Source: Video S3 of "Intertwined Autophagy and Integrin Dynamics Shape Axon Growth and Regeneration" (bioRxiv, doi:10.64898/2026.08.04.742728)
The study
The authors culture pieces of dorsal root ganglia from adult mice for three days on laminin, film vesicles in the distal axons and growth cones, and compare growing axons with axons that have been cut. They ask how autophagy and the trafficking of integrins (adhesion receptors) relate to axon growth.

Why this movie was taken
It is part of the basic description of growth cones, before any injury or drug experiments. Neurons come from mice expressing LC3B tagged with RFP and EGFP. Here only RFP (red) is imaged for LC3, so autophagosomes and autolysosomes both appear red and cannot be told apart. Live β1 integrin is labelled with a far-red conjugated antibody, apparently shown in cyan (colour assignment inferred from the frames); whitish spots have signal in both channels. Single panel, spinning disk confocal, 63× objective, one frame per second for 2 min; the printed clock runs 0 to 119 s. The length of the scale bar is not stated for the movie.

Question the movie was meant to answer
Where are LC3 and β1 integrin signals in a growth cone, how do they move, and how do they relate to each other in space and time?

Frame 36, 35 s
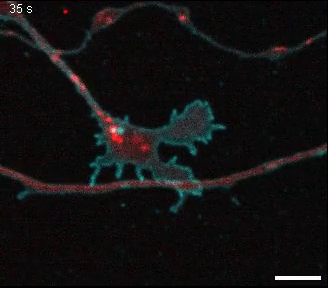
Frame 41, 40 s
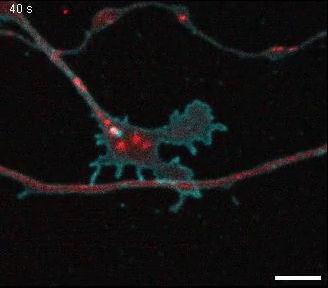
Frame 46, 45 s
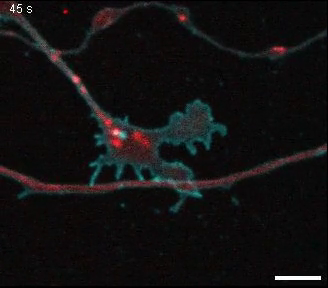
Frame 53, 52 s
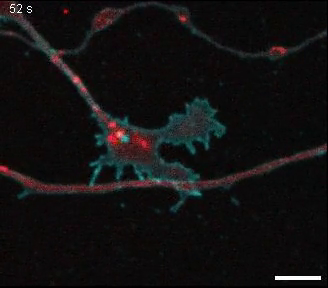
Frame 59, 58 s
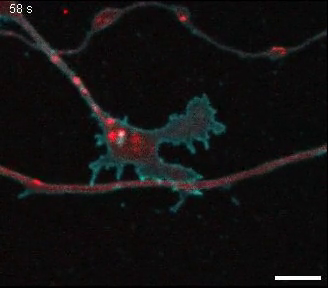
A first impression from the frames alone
Three different organelles appear to rotate around each other in the same sense. Seen: around 35 s the LC3 clump sits beneath the dual-labelled punctum (on its side facing the neighbouring axon) and the integrin-rich spot sits on its distal-lobe side. By 58–65 s the clump lies on the shaft-side flank and the integrin spot lies beneath, so both neighbours have turned about a quarter circle in the same direction while staying close. By about 76 s the clump is toward the shaft and the integrin spot has detached. The notes treated these as separate contacts, slides and flank changes. Inference: a turning microtubule loop, swirling cytoplasm, or a linked organelle cluster could move all three, and this would explain the brief joint slide at 60–62 s. An LC3 body lies beneath the punctum again at 95–103 s, so the turn may reverse, but its identity is uncertain.

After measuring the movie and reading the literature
Three touching organelles turn together, then separate
Once, at the neck of one nerve growth cone, three neighbouring vesicle bodies turned roughly a quarter circle in the same direction within 12 seconds and then came apart; what turned them was not tested.

This is one event in one growth cone, and the test that would settle its cause, a tether or microtubule label with 3D imaging, cannot be done with these data. A search of three other movies found no second case among 25 close triads.

Three bodies sit where the axon opens into the cone: a punctum carrying LC3 and b1 integrin, an integrin-rich spot poor in LC3, and an LC3 clump. The first reader thought they turn around each other in the same sense. They do, but for less time than claimed. Between frames 50 and 62 the integrin spot moved 100 degrees and the clump 84 degrees around the punctum, and the line joining clump to integrin spot, which does not use the punctum, turned 90 degrees. Spacing was roughly kept, and the punctum and integrin spot stayed about 0.75 um apart over frames 30-68. Drift and tracking noise are far too small to explain this.

Several measurements speak against a rigid unit. Ending one frame earlier gives 96, 69 and 73 degrees. The angle at the punctum varied from 68 to 105 degrees, and angle steps correlate weakly (r = 0.32). Just before, the clump slid round while the integrin spot went slightly the other way; just after, they diverged. The supposed reversal at 95-103 s cannot be tested, since the integrin spot has left and the clump has merged with others.

A swirl of the whole central domain is unlikely: two neighbouring LC3 bodies ended at the bearings where they began, though they wandered by about 10 degrees and weak positive flow remained outside the triad. My best reading, at about even odds, is a loosely linked or touching cluster turned by forces on its members. Link and motors are inference. The main rival is chance passage in a narrow neck. Random-direction steps reached such a turn in at most 2% of simulations, but the event was chosen by eye and the null has no neck walls.

The paper already reports close proximity and coordinated movement of LC3 and integrin vesicles, citing this cone, and suggests endosome-autophagy crosstalk. I found no mention or plot of rotation in Figs 1 and 5 or the passages read. The nearest paper opened shows single endosomes turning in jumps attributed to motor exchange. What is left as new is one example of three differently labelled bodies turning in the same sense for about 12 seconds: a modest new case of a known kind.

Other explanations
1. Independent vesicles passing in a narrow neck (C toward the shaft, I toward the cone): about 0.33. For: one event chosen by eye, weak step correlation (r = 0.32), independent motion before and after, and most of the turn comes from I and C moving rather than D. Against: p at most 0.019 in a null that lacks neck confinement; spacing roughly kept.
2. Turning or bending microtubule loop: about 0.09. Not testable here, no microtubule label; nothing specific supports it.
3. Depth overlap or blended spots: about 0.05. D-I spacing is only about 1.3 mean spot widths at half maximum and D's brightness fluctuates. Against: spots are separate in single channels.
4. Swirl of the central domain: about 0.03. Against: net bearings of the shaft vesicle (-115 to -117 deg) and central clump (6 to 8 deg) did not change. For: those bearings wandered up to 10 and 12 deg in between and returned, and tangential flow outside the triad stayed positive (red 1.06 then 0.80 px, against 2.19 within; green 0.39 then 0.22, against 1.34).
5. Drift or stage rotation: below 0.01.

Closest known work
Nearest opened: PMC11304332 (passages read). Single endosomes in U2OS cells make discontinuous angular jumps during runs and pauses, attributed to motor binding and detachment. Same: stepwise turning of an endocytic body. Differs: one nanorod-loaded endosome turning on itself, not three bodies; not neurons. What is left as new: one example of three differently labelled bodies turning in the same sense.
PMC5638882 (passages read): nanorod cargo rotates and twists along microtubules. Same: rotating cargo. Differs: single cargo, no LC3.
Abstracts only: PMC8186482, late endocytic organelles joined by filamentous tethers in HeLa cells; PMC12143387, HOPS-dependent autophagosome-lysosome clusters in fly cells; PMC6890474, RNA granules hitchhiking on lysosomes; PMC6884526, amphisomes at presynaptic boutons. All concern linkage or joint transport; rotation is not mentioned in the abstracts shown.

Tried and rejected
Reference-point artefact: rejected, the edge not using D turned 90 deg. Swirl of the central domain: disfavoured, not fully excluded. Drift or repeated frames: rejected. Co-rotation over all of 31-77: rejected. Reversal at 95-103 s: not supported. Frames before 30: D-I fit distance changes between 6.4 and 14.8 px; some of this is real separation, some may be misfit, and it was not used. The first montage was wrongly cropped and replaced. S9 and S11 could not be used.

